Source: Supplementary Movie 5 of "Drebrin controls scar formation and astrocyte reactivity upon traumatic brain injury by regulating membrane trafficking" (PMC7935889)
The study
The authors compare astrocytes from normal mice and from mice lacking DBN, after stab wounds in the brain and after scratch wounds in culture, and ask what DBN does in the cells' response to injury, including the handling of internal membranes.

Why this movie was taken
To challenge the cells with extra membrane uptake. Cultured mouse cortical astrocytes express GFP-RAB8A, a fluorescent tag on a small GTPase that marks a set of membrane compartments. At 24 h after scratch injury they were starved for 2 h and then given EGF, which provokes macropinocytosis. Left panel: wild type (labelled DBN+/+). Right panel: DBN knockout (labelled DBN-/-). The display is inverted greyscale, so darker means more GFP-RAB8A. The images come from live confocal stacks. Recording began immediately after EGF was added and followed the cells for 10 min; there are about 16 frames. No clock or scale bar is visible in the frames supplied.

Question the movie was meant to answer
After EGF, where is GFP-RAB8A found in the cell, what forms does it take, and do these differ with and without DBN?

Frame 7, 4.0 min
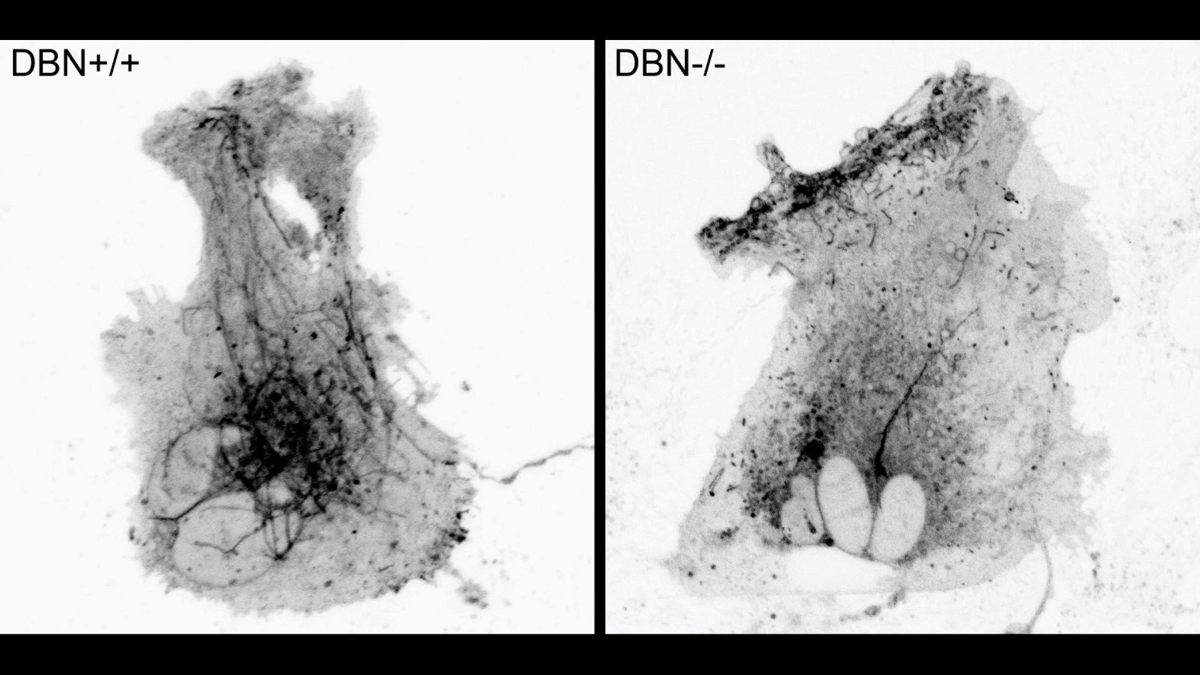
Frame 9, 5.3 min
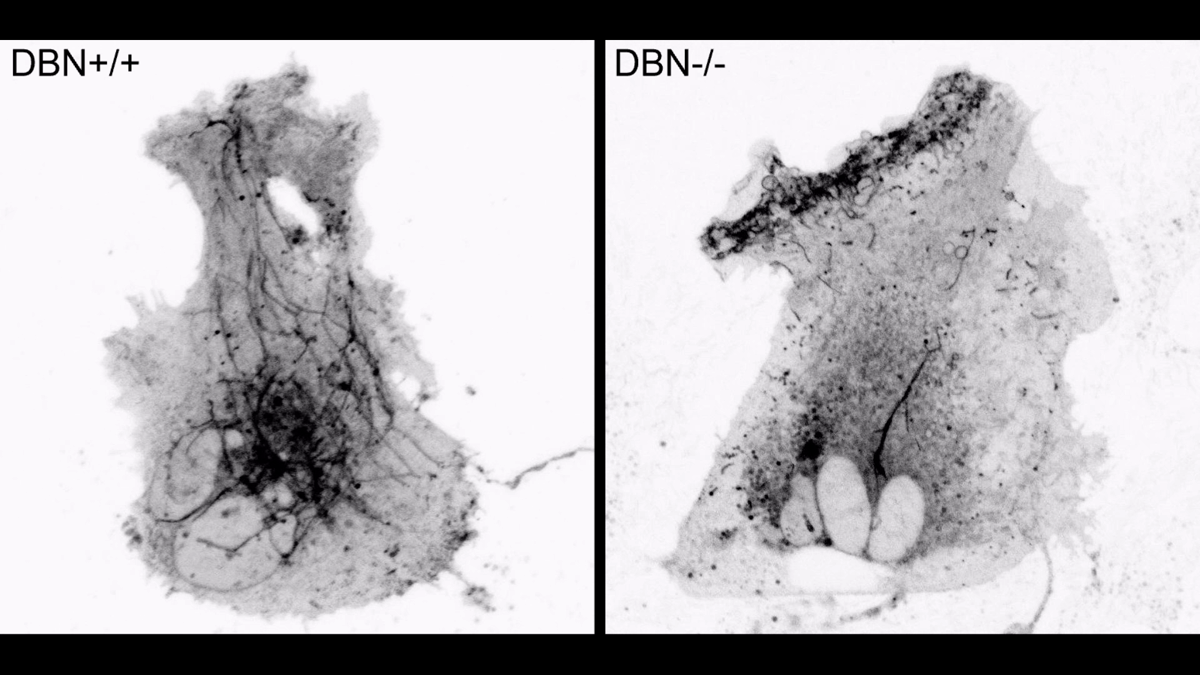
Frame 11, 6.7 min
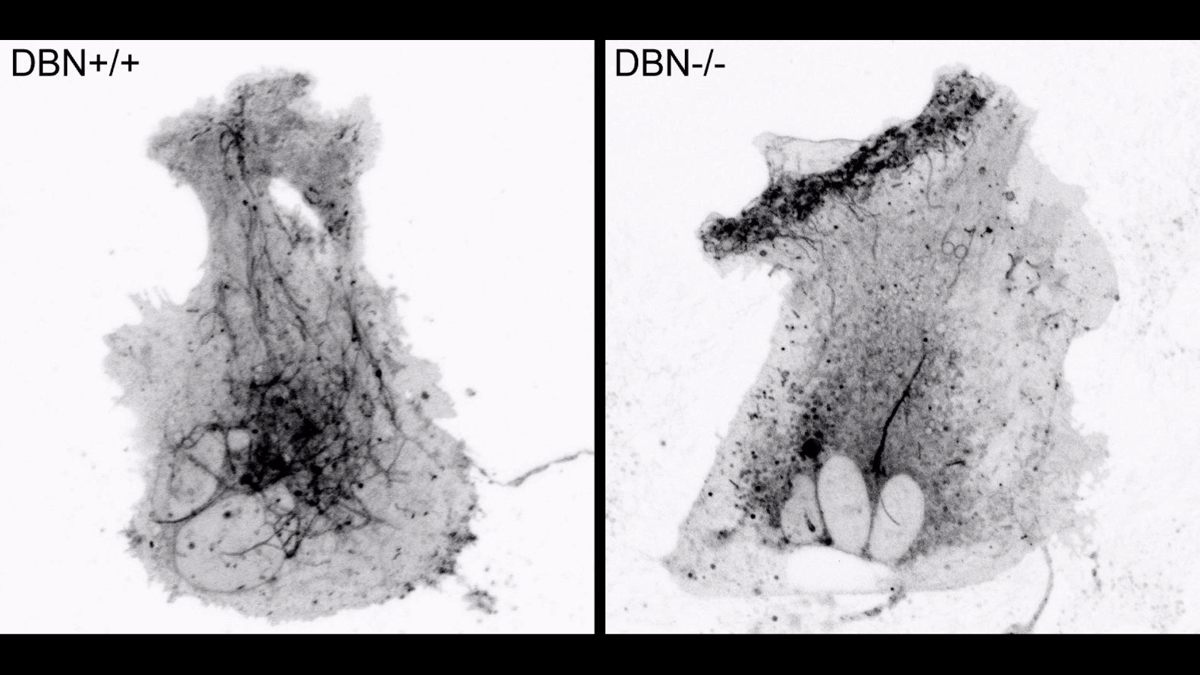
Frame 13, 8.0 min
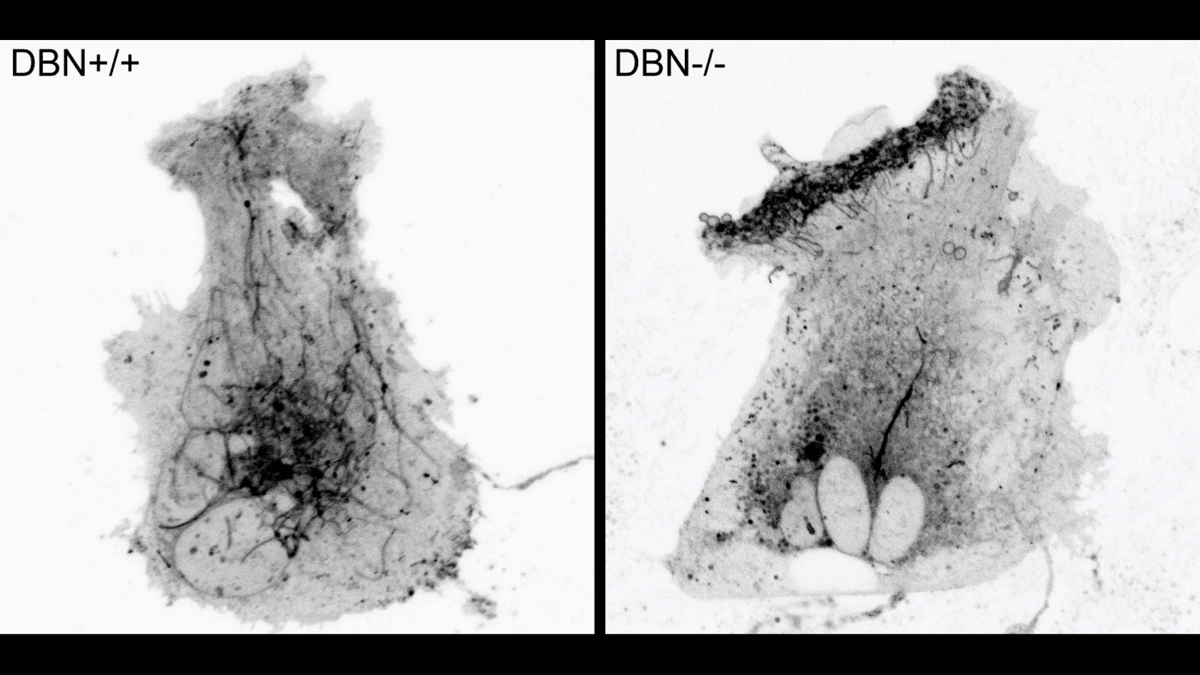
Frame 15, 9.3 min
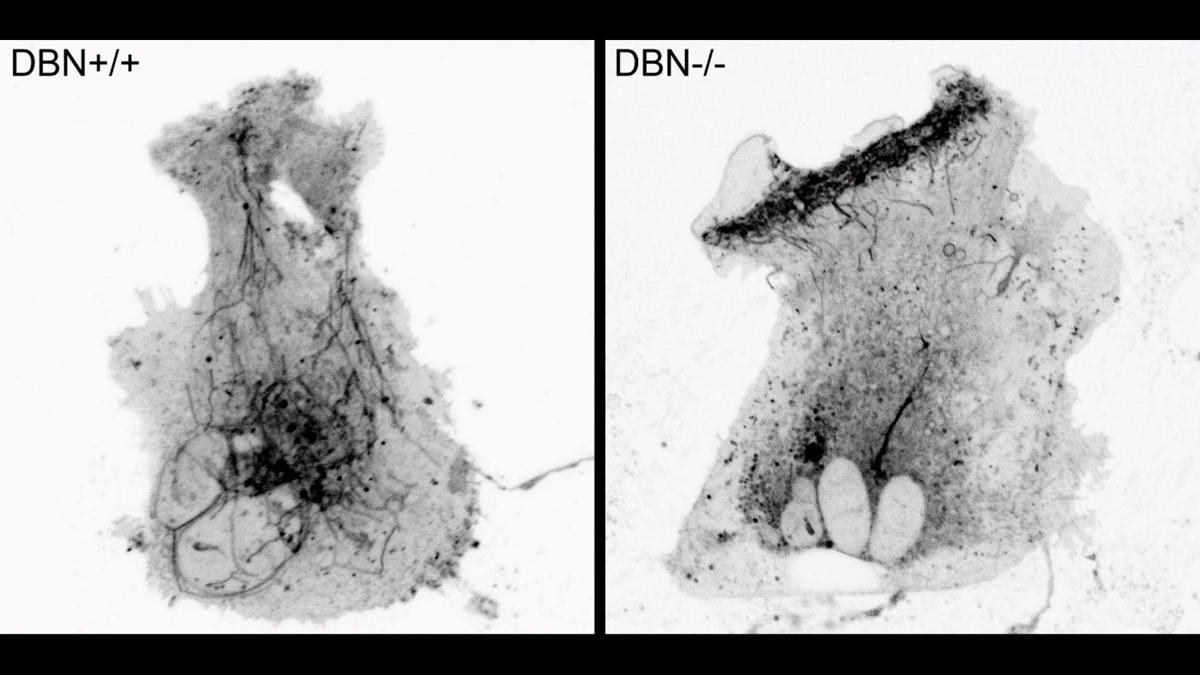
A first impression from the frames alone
Without DBN, RAB8A membrane piles up at one edge, the band straightens, and it sprouts a comb of inward tubules. Frames: a ragged strip of puncta and short tubules becomes a wider, denser, nearly straight bar. From about 8 min, fine tubules project inward from it, roughly perpendicular to the edge, and lengthen to 9.3-10.0 min. Known: RAB8A tubules usually run along microtubules and depend on a balance of pulling and scission. Inference: membrane is delivered or taken up at this edge faster than it is cleared, and tubules start locally but never connect to the cell centre. This inverts the wild-type layout, where tubules radiate from a perinuclear hub, so DBN loss may shift where RAB8A membrane is held rather than simply block tubulation. Edge contraction or folding could also thicken the band.

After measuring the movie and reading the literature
Membrane packs at knockout edge; tubules not new
In the one drebrin-lacking astrocyte filmed after EGF, a strip of RAB8A-marked membrane behind one ruffling edge becomes denser and more even, in line with the accumulation the authors report, while the short inward tubules were present from the first frame and do not clearly increase.

First, what cannot be decided. There is one EGF-treated knockout cell, no untreated knockout cell followed for the same time, and one fluorescent channel. Whether EGF or loss of drebrin causes the change, and whether membrane is taken up, recruited or folded, is untested.

What is seen is this. RAB8A marks tubular membrane compartments that in the wild-type cell stretch along its length. In the knockout cell much RAB8A lies in a strip behind one ruffling edge. Signal above local cytoplasm is flat to frame 7, then rises by about half; a fixed box gains 19%. The area above a low threshold barely changes while the darkest area triples, so the strip mainly fills in. The opposite edge, outside debris and wild-type edge show no late rise, although a small brightness step occurs at frame 8. The outline becomes more even, mostly before the filling, by two measures of three.

The late comb of tubules is not supported. Inward tubules are already visible in the first frames. Their attached length dips near frame 10 and does not exceed its start. A threshold-free orientation test changes from 0.512 to 0.526-0.541, and texture behind the strip falls. In Movie 7, where CK-666 visibly releases tubules, the same test moves from about 0.48 to 0.57 and texture rises strongly.

Over the whole movie, signal lost behind the strip and in mid-cell could cover the gain. In frames 7-16 those zones are nearly flat, so the late gain has no visible donor. Both facts fit several mechanisms.

The most likely basis is the authors' own: RAB8A membrane held at the edge in Arp2/3-rich actin. A similar dense band exists in 1 of 3 independent movies, a knockout cell without EGF, and CK-666 releases tubules from it along microtubules. That band does not grow, and the Movie 3 knockout cell has none.

The source paper states that RAB8A membrane accumulates beneath the plasma membrane after EGF, and its Movie 6 description names short tubules. Fig. S7A shows these very cells; its panels match knockout frames 9-13 and wild-type frames 6-10 by eye, so its time labels need care. Edge retention of Rab8 after GRAF1 loss and inward Rab8a/Rab10 tubules from ruffling zones are known. What is left is an unreported time course in one cell.

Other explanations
1. Edge contraction, folding or thickening in a projected stack (about 30% as main cause, may co-occur). For: outline evens out, strip behind it loses signal, no volume marker. Against: outer edge nearly still and band somewhat wider; but with frame 1 as the start the widening is small.
2. RAB8A protein recruited from cytosol without more membrane (about 30% as contributor). For: strip and mid-cell signal fall over the movie. Against: they are nearly flat in frames 7-16 when the band grows. My earlier small mid-cell box (111 at frame 8, 102 at frame 16; but 103 at frame 1) is not a reliable donor sign.
3. Focus, gain or bleaching (about 10%). A step occurs at frame 8 and the deep cell gains slightly late; the opposite edge and debris do not follow. Wild type is a separate recording, so it is only a partial control.
4. Cell-to-cell variation rather than DBN loss: cannot be excluded, one cell per genotype and very different shapes.
5. Comb newly triggered by an overfilled band (about 5%): counts, length, orientation and texture do not support it.

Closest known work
PMC7935889 (source, opened in passages): nearest; same cell, same accumulation and short tubules. Left as new: only the one-cell time course and the evening of the outline.
PMC5358338 (opened in passages): HeLa cells lacking GRAF1 accumulate Rab8 at tips of static protrusions; Rab8 tubules form from the cell edge and macropinosome-like structures. Same: Rab8 held at an edge when turnover is disturbed. Differs: GRAF1, cell type, no EGF.
PMC8203412 (opened in passages): in RAW264 macrophages Rab10 tubules, with Rab8a co-localised, grow from unclosed macropinocytic cups and move inward along microtubules. Same: inward tubules from a ruffling zone. Differs: optogenetic Rac1, no DBN loss.
PMC8113518, PMC8047104 (abstracts only, not opened): Rab8A recycling tubules and Arp2/3 on endosomes, background.

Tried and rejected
High-threshold ridges suggested loss and regrowth of tubules (144, 27, 168 px at frames 1, 10, 16); lower thresholds gave a shallower dip, and a threshold-free orientation test showed little change while texture fell, so sprouting was rejected. Tubule angle was threshold-dependent (32 degrees at one setting, 51 at another, frame 16). Line crossings did not respond to CK-666 in Movie 7 (16-24 before, 18-24 after), so they are a weak test; ridge length and orientation did respond and carry the negative result. The Movie 7 control is upscaled and scaled differently, so effect sizes are not directly comparable; ridge length there was already 531-784 px in some pre-drug frames. My earlier claim that the mid-cell supplies the late gain was dropped after the mass balance. Display drift was not fully excluded, as the frame-8 step shows. No pixel size assigned.

